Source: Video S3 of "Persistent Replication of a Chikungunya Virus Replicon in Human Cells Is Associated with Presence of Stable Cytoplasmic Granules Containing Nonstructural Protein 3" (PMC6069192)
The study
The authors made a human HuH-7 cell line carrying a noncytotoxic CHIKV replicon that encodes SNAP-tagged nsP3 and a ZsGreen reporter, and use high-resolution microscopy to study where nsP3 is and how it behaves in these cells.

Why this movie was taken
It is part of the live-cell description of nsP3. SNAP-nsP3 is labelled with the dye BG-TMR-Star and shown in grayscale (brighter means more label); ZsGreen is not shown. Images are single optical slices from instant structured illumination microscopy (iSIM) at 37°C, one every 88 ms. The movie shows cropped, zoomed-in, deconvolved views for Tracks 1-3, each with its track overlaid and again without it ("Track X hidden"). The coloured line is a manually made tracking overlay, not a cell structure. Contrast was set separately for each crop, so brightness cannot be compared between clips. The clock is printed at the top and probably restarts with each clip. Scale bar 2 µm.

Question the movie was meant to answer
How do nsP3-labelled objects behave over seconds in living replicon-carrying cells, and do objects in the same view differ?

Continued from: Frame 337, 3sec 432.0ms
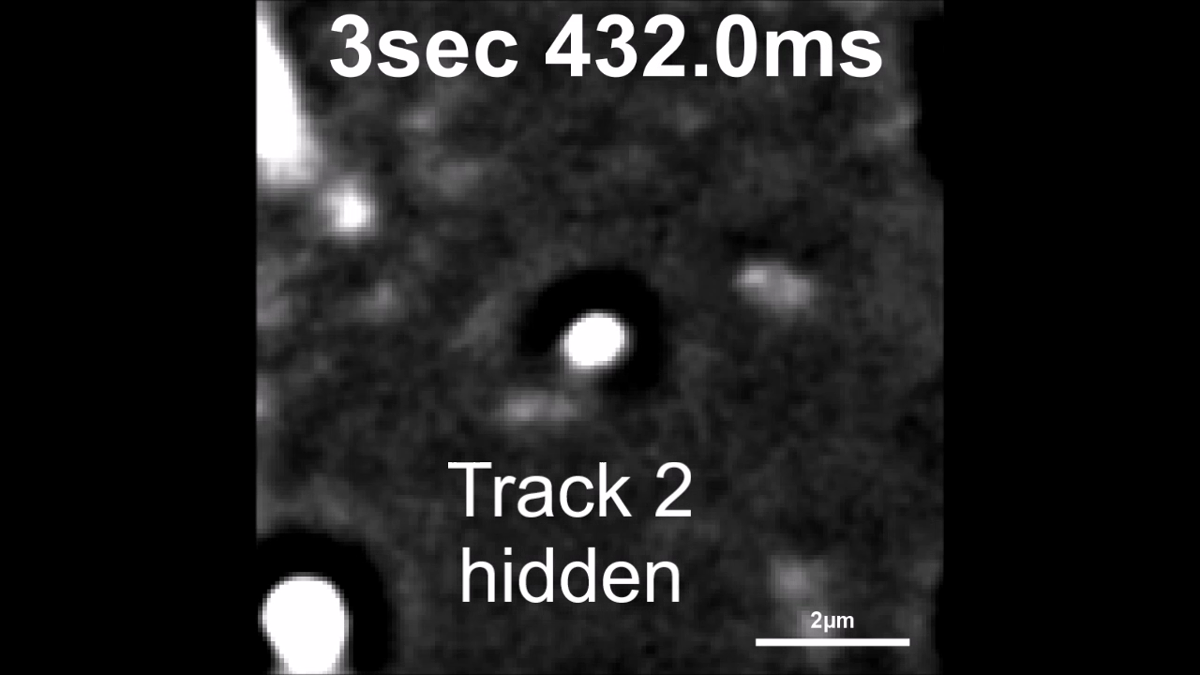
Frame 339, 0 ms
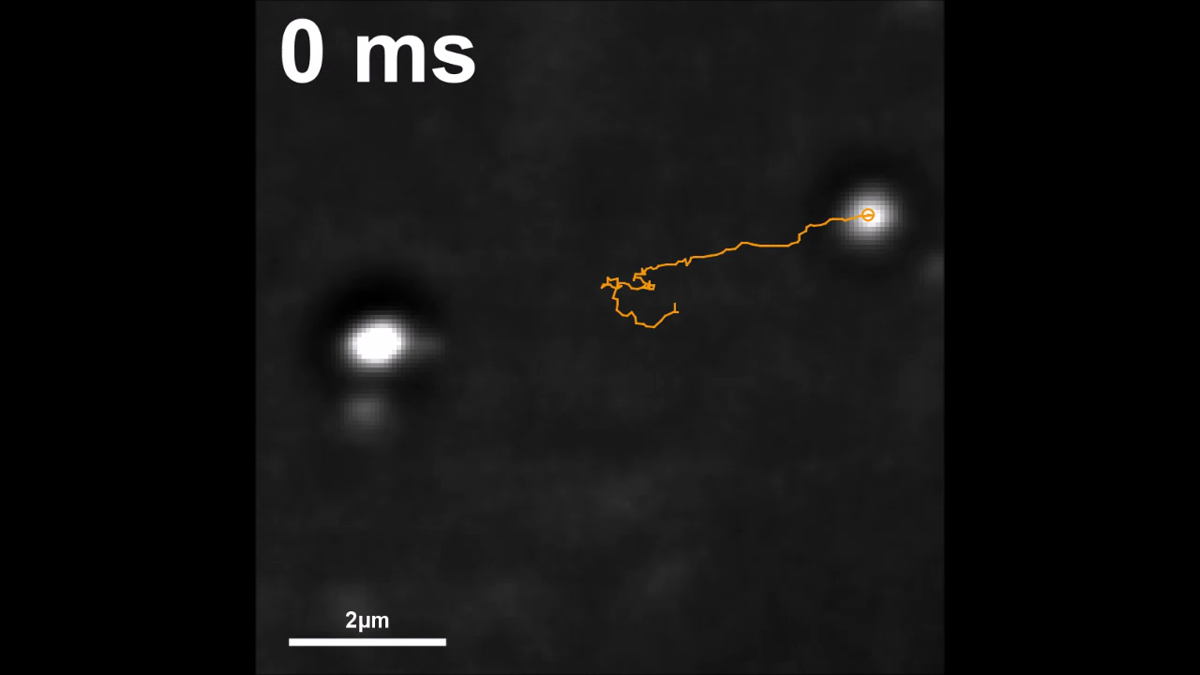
The tracked nsP3 assembly is now a compact, round granule about half a micrometre across, rather than a dim spot lost in the cytoplasmic pool. This is a third view with its own contrast, so the darker cytoplasm does not mean nsP3 has left the diffuse pool. A brighter granule a few micrometres away has a faint side projection and a dim neighbour, the same kind of close grouping seen in the other two views.

If the marker is the starting point, the track predicts a fairly straight run of about 3 µm, then repeated reversals within roughly 0.7 µm, and finally a curved path leading partly back. That would fit motor-driven transport giving way to tethering, opposing motors or local diffusion, followed by a new run, perhaps on another filament. The route stops well short of the brighter granule, so it predicts no contact with it. If this granule does run, compact nsP3 granules are not always anchored, further weakening size as the limit. Speed cannot be judged yet.

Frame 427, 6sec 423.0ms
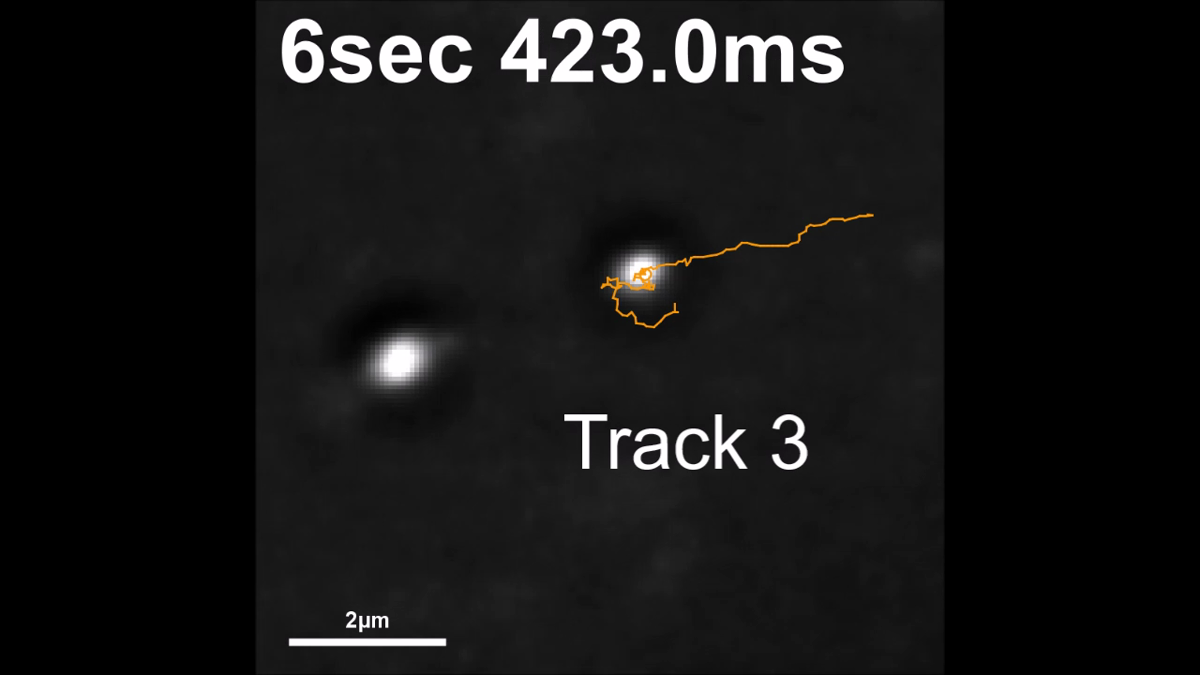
A compact nsP3 granule runs persistently, confirming the straight first leg predicted by the track and showing that such granules are not always anchored. It covers about 3 µm in 6.4 s, holding about 0.5 to 0.6 µm/s until 4.2 s, then slowing to about 0.3 µm/s as it enters the knotted part of its route. That is slower than the dim travellers. Such a steady heading still favours motor transport, and the lower speed could reflect a different motor, drag from the crowded cytoplasm or intermittent attachment; size may affect speed without preventing transport.

The granule dims and softens until about 1.8 s, losing almost half its signal, then recovers by about 3.5 s with a brighter core than at the start. Bleaching cannot explain that recovery; it probably moves through the optical slice rather than losing and regaining nsP3.

The brighter granule shifts only about 0.4 µm, in a different direction, arguing against shared flow or stage drift. Its side projection remains, faintly, while its dim neighbour is mostly lost within a second, so that grouping was brief or left focus.

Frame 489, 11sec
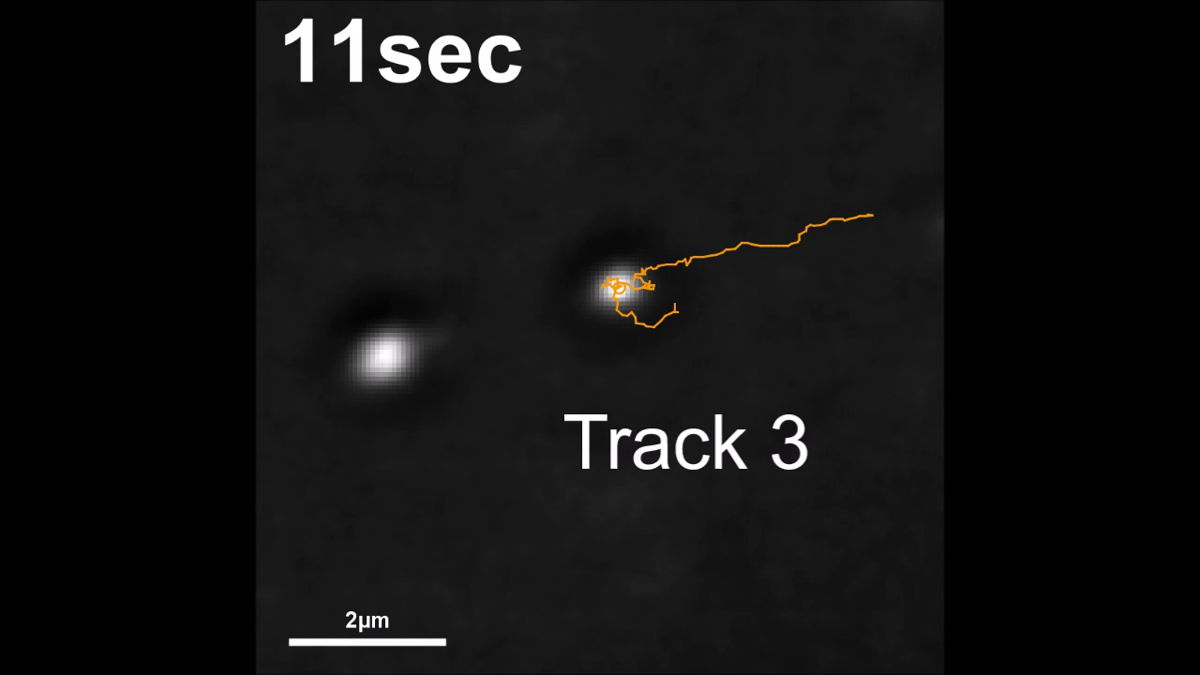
The compact nsP3 granule has stopped its long run and now shuttles within about half a micrometre, so the same assembly switches between directed travel and local wandering. It shifts only about 0.15 µm from 6.4 to 8.6 s, then advances roughly 0.6 µm by 10.2 s at 0.3 to 0.4 µm/s before stepping back about 0.2 µm by 11 s. Loss of motor engagement, opposing motors or a loose tether could produce this. These steps are short enough that confined diffusion could also account for them, unlike the earlier run.

No nsP3 partner is visible beside the granule, so an encounter with another labelled assembly is not needed to explain this pause; an unlabelled obstacle remains possible.

The brighter granule creeps about 0.2 µm without a comparable reversal, so the back-and-forth belongs to the tracked granule. Both granules dim, probably through bleaching or a focal shift, so this is not good evidence of nsP3 release.

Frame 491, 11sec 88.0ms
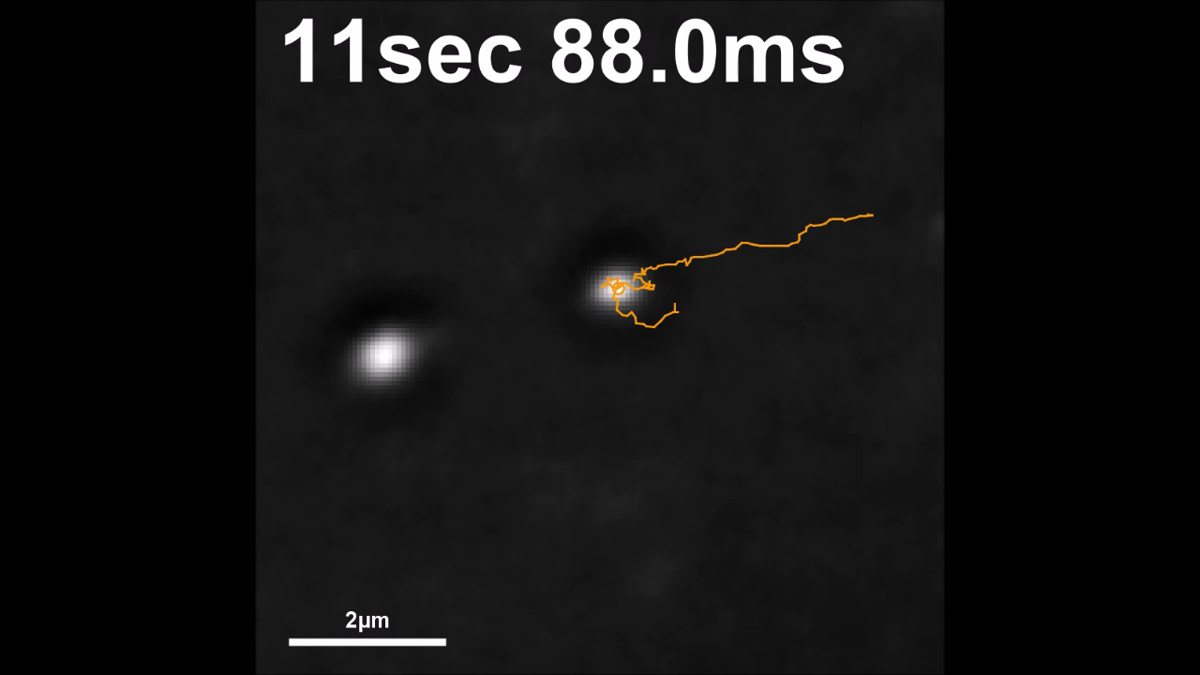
The tracked nsP3 granule is still paused, with no resolvable change over this single 88 ms step. Its apparent shift of about 0.05 µm is within the uncertainty of locating its blurred centre, and the brighter granule also holds its position and shape.

An interval this short still sets one limit. A granule moving at the dim travellers' 2 µm/s would have shifted nearly 0.2 µm, so transport that fast is not under way here. At this granule's own earlier run speed of 0.5 to 0.6 µm/s, however, one step would cover only about 0.05 µm, so slow motor stepping and tethered jitter cannot be told apart. What marks this as a pause is the lack of net progress over the preceding seconds.

The granule remains at the knotted part of its route and has not started along the final curved path, so whether it resumes directed transport is still open.

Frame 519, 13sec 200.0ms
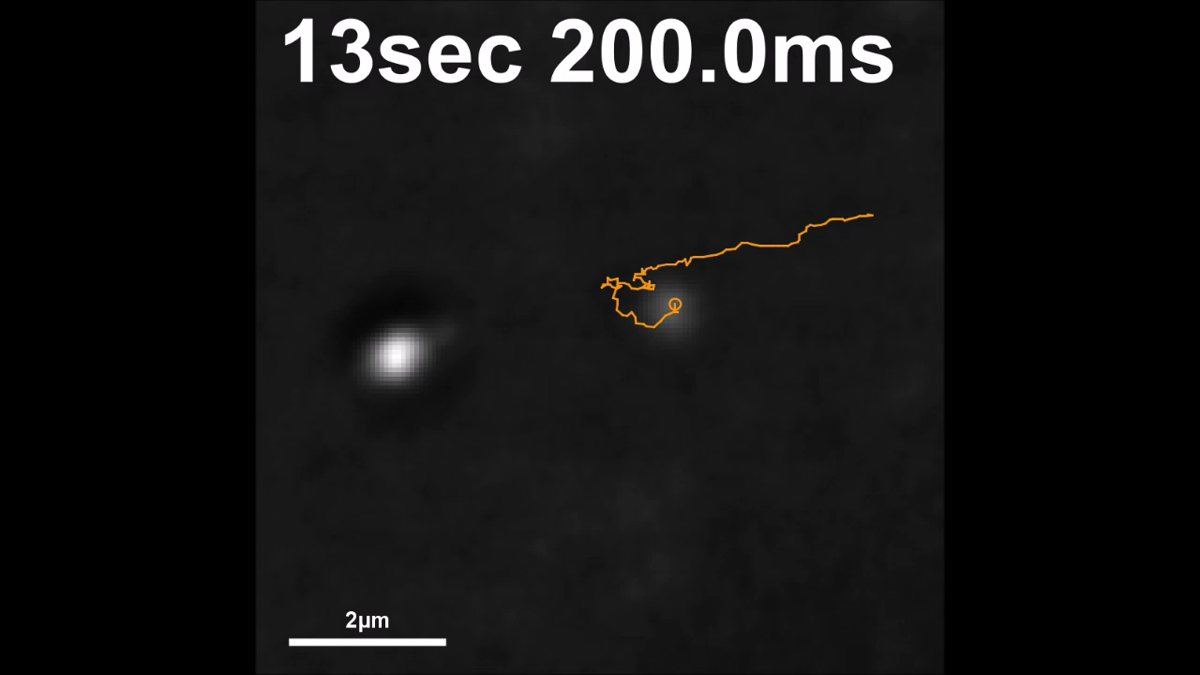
The compact nsP3 granule leaves its pause and turns along the final curved path, drawing away from the brighter granule. It moves about 0.8 µm net in 2.1 s, along a bent route of roughly 1.1 µm at about 0.5 µm/s. That matches its first run and suggests renewed motor engagement, perhaps in the opposite direction or on another filament. The evidence is weaker than for the first run, because the path is short and curved enough for a loosened tether or local diffusion to produce it.

The granule dims sharply between 11.5 and 11.9 s, then stays faint and broad, while its neighbour remains bright and sharp. Selective bleaching is unlikely; the granule most likely moved axially out of the slice, as in its earlier, reversible dimming. Without recovery here, partial dispersal of nsP3 cannot be excluded.

The neighbour shifts only about 0.15 µm, so granules in one cell region again differ in mobility.

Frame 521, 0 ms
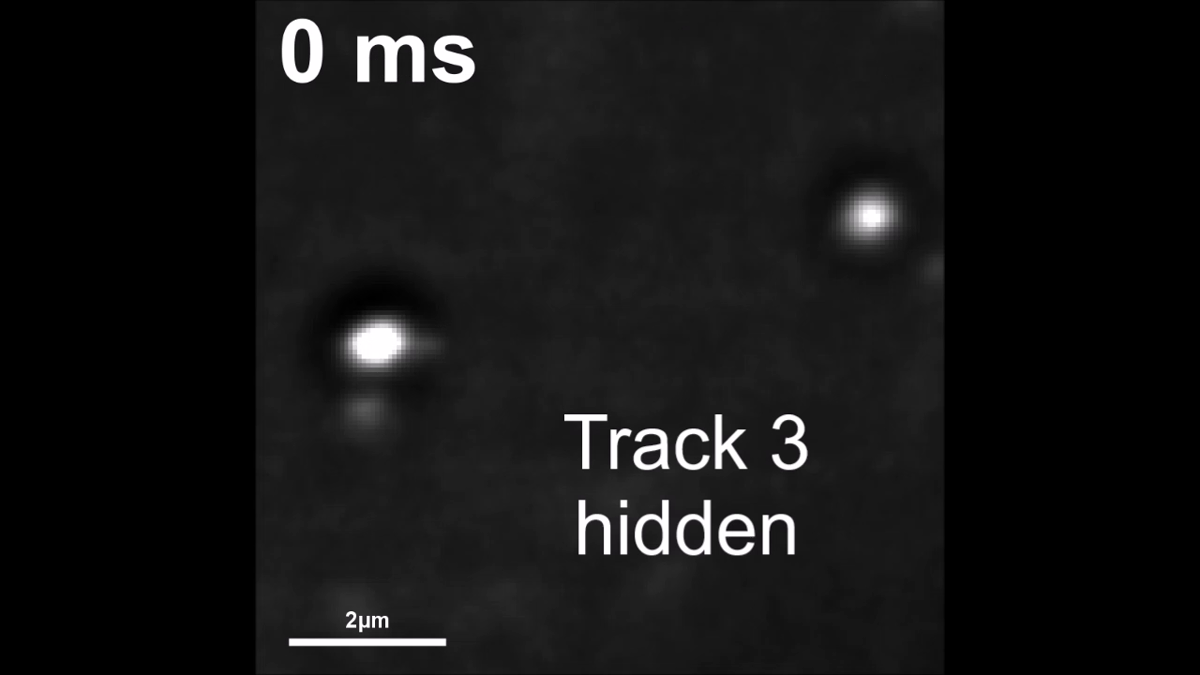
No new event has occurred: the same nsP3 granules are back at their starting positions with the track removed, so the restored brightness is not reassembly or renewed nsP3 recruitment.

Set against the end of the run, this state shows how differently the two granules behaved. The tracked one ends about 2.8 µm from here, while its brighter neighbour ends only about 0.3 µm away. That is less than the 0.4 µm it had shifted by 6.4 s, so it probably wanders around a local anchor instead of travelling slowly.

No distinct nsP3 spot occupies the future pause site or endpoint now. This supports identifying the faint, broad signal at 13.2 s as the arriving granule, not a resident uncovered by bleaching, although another assembly entering focus remains possible.

The neighbour's side projection is present at both times, but it and the granule's long axis have both turned by 20° or more in the same direction, hinting that they form one body, although fading saturation could alter the apparent shape. Its dim companion is gone by the end, so that association was looser, or the companion left focus.

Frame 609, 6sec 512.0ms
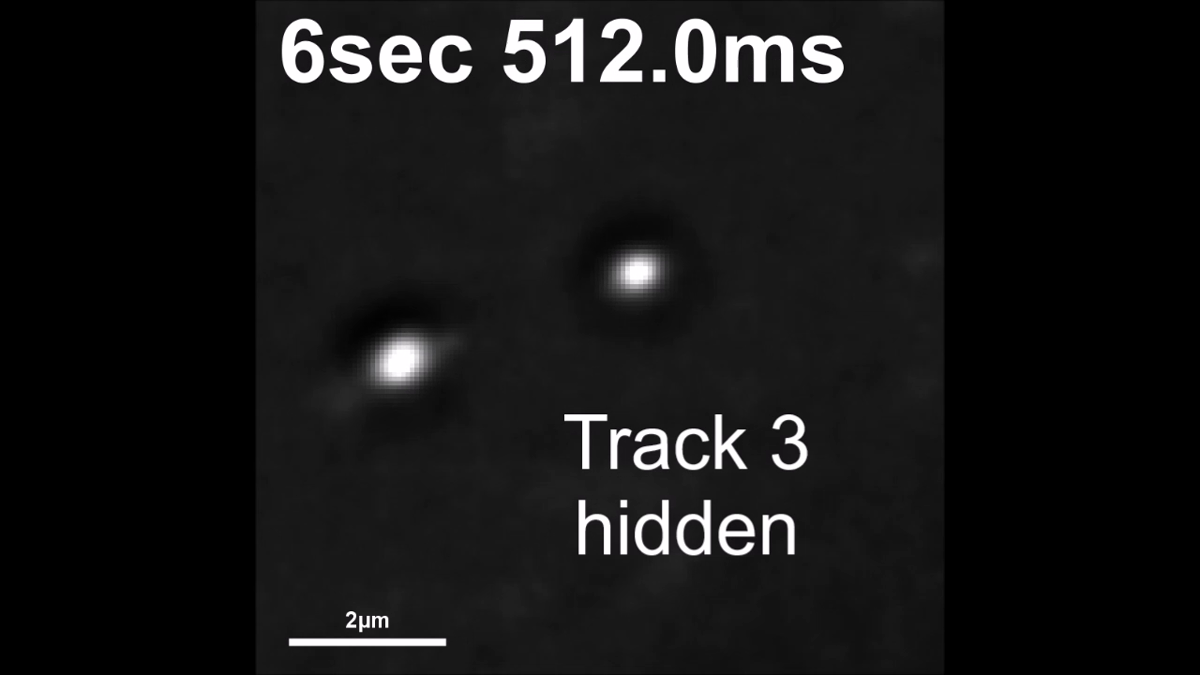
The compact nsP3 granule's run is the same one seen with the track overlaid. It advances about 3 µm with no reversal, at about 0.5 to 0.6 µm/s until 4.4 s, then slows to 0.3 to 0.4 µm/s. It holds its pace while blurring and re-sharpening, so it probably rides a path that dips through the optical slice, consistent with motor transport along a tilted filament.

The less mobile neighbour turns as well as creeping 0.4 µm. Its side projection and long axis have already swung roughly 25° by 6.5 s, as expected if the projection is firmly joined to it, although fading saturation could alter the apparent shape.

Its dim companion shifts about half a micrometre away by 1.2 s as it fades, favouring separation over simple focus loss, and by about 6.5 s a dim body lies against the neighbour's opposite end; whether it is the same one cannot be told. Farther off, another small assembly drifts about 0.6 µm between 1.2 and 4.4 s, then nearly vanishes, probably by leaving the slice. At about 0.2 µm/s, its drift could be tethered or diffusive, so it is not clear transport.

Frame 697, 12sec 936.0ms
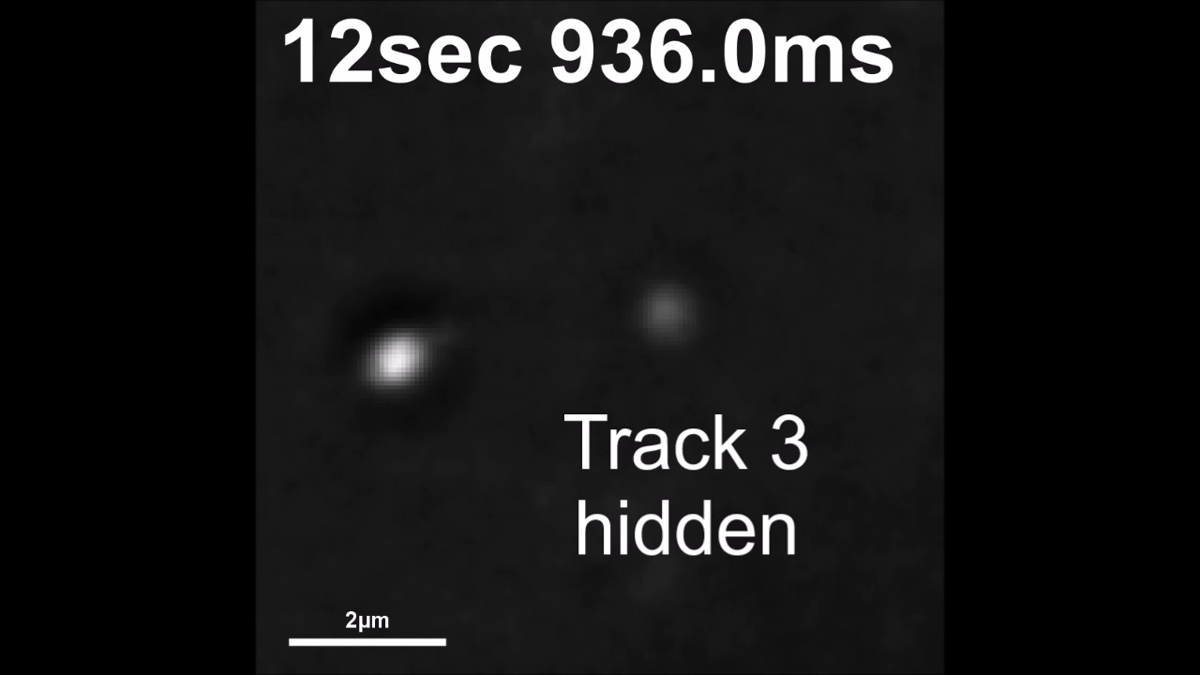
The nsP3 granule goes through one pause, a short hop toward its brighter neighbour, a second pause, then a turn away. After 6.5 s it moves only about 0.25 µm in 2 s. It then heads toward the neighbour by about 0.65 µm until 10.2 s, steps back about 0.2 µm by 10.6 s, holds until about 11.2 s, and covers about 0.9 µm along a bent path by 12.9 s, at 0.4 to 0.5 µm/s. Stops broken by moves near its earlier run speed fit intermittent motor engagement better than continuous local wandering, though a shifting tether remains possible.

The granule's sharp dimming coincides with its departure, so it probably dives out of the slice as it turns, and its true speed would be higher than measured.

The neighbour shifts about 0.15 to 0.2 µm during the hop and returns about 0.1 µm during the departure. Slight shared cytoplasmic movement or drift may contribute, but it is too small to explain the tracked granule's route.

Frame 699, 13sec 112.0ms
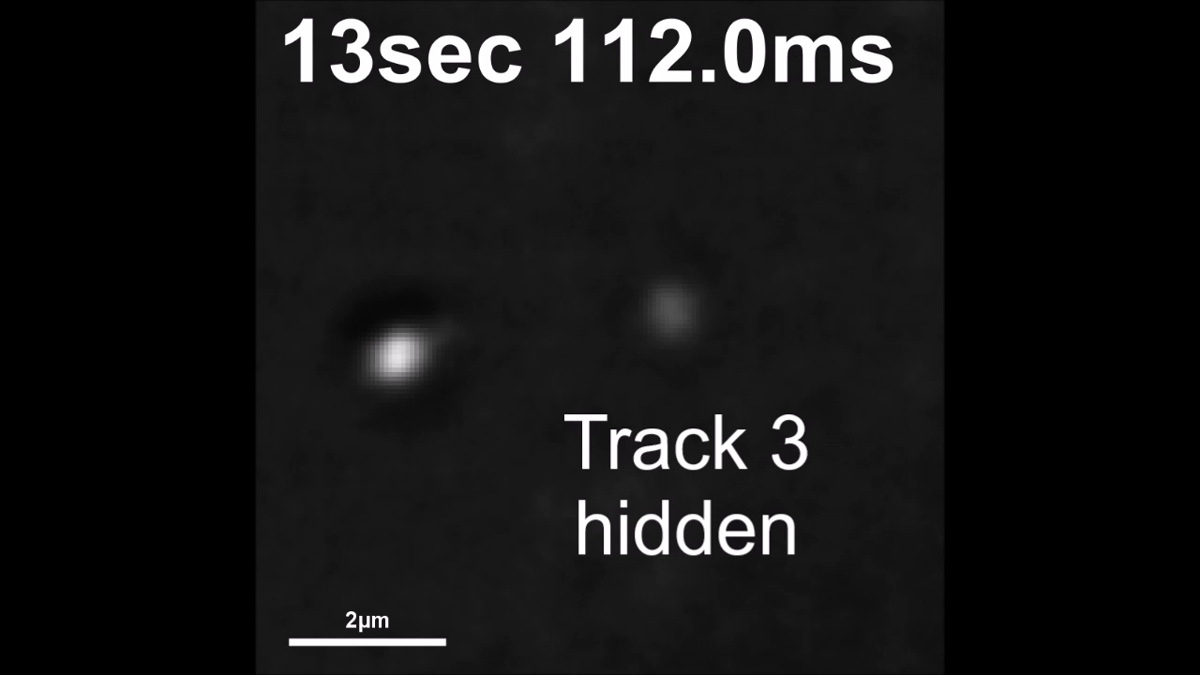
The tracked nsP3 granule does nothing clearly new in these 176 ms. It shifts about 0.1 µm farther from its brighter neighbour, which would match its earlier 0.5 µm/s, but a step this small is close to the error in locating such a blurred centre. It may still be travelling, and this interval cannot show whether the second run has ended. The granule also stays faint and broad, so the axial move out of the slice remains the likeliest cause of its dimming, still without the recovery that would rule out some nsP3 loss.

The neighbour moves only about 0.05 µm and keeps its side projection, as expected for a locally anchored body.

Across the three views, nsP3 assemblies ran, paused or stayed nearly still within micrometres of each other, which points to individual attachment or tethering, probably to microtubule motors. Because the tracks were hand-picked, they do not show what fraction of assemblies moves, or whether moving ones carry viral RNA.

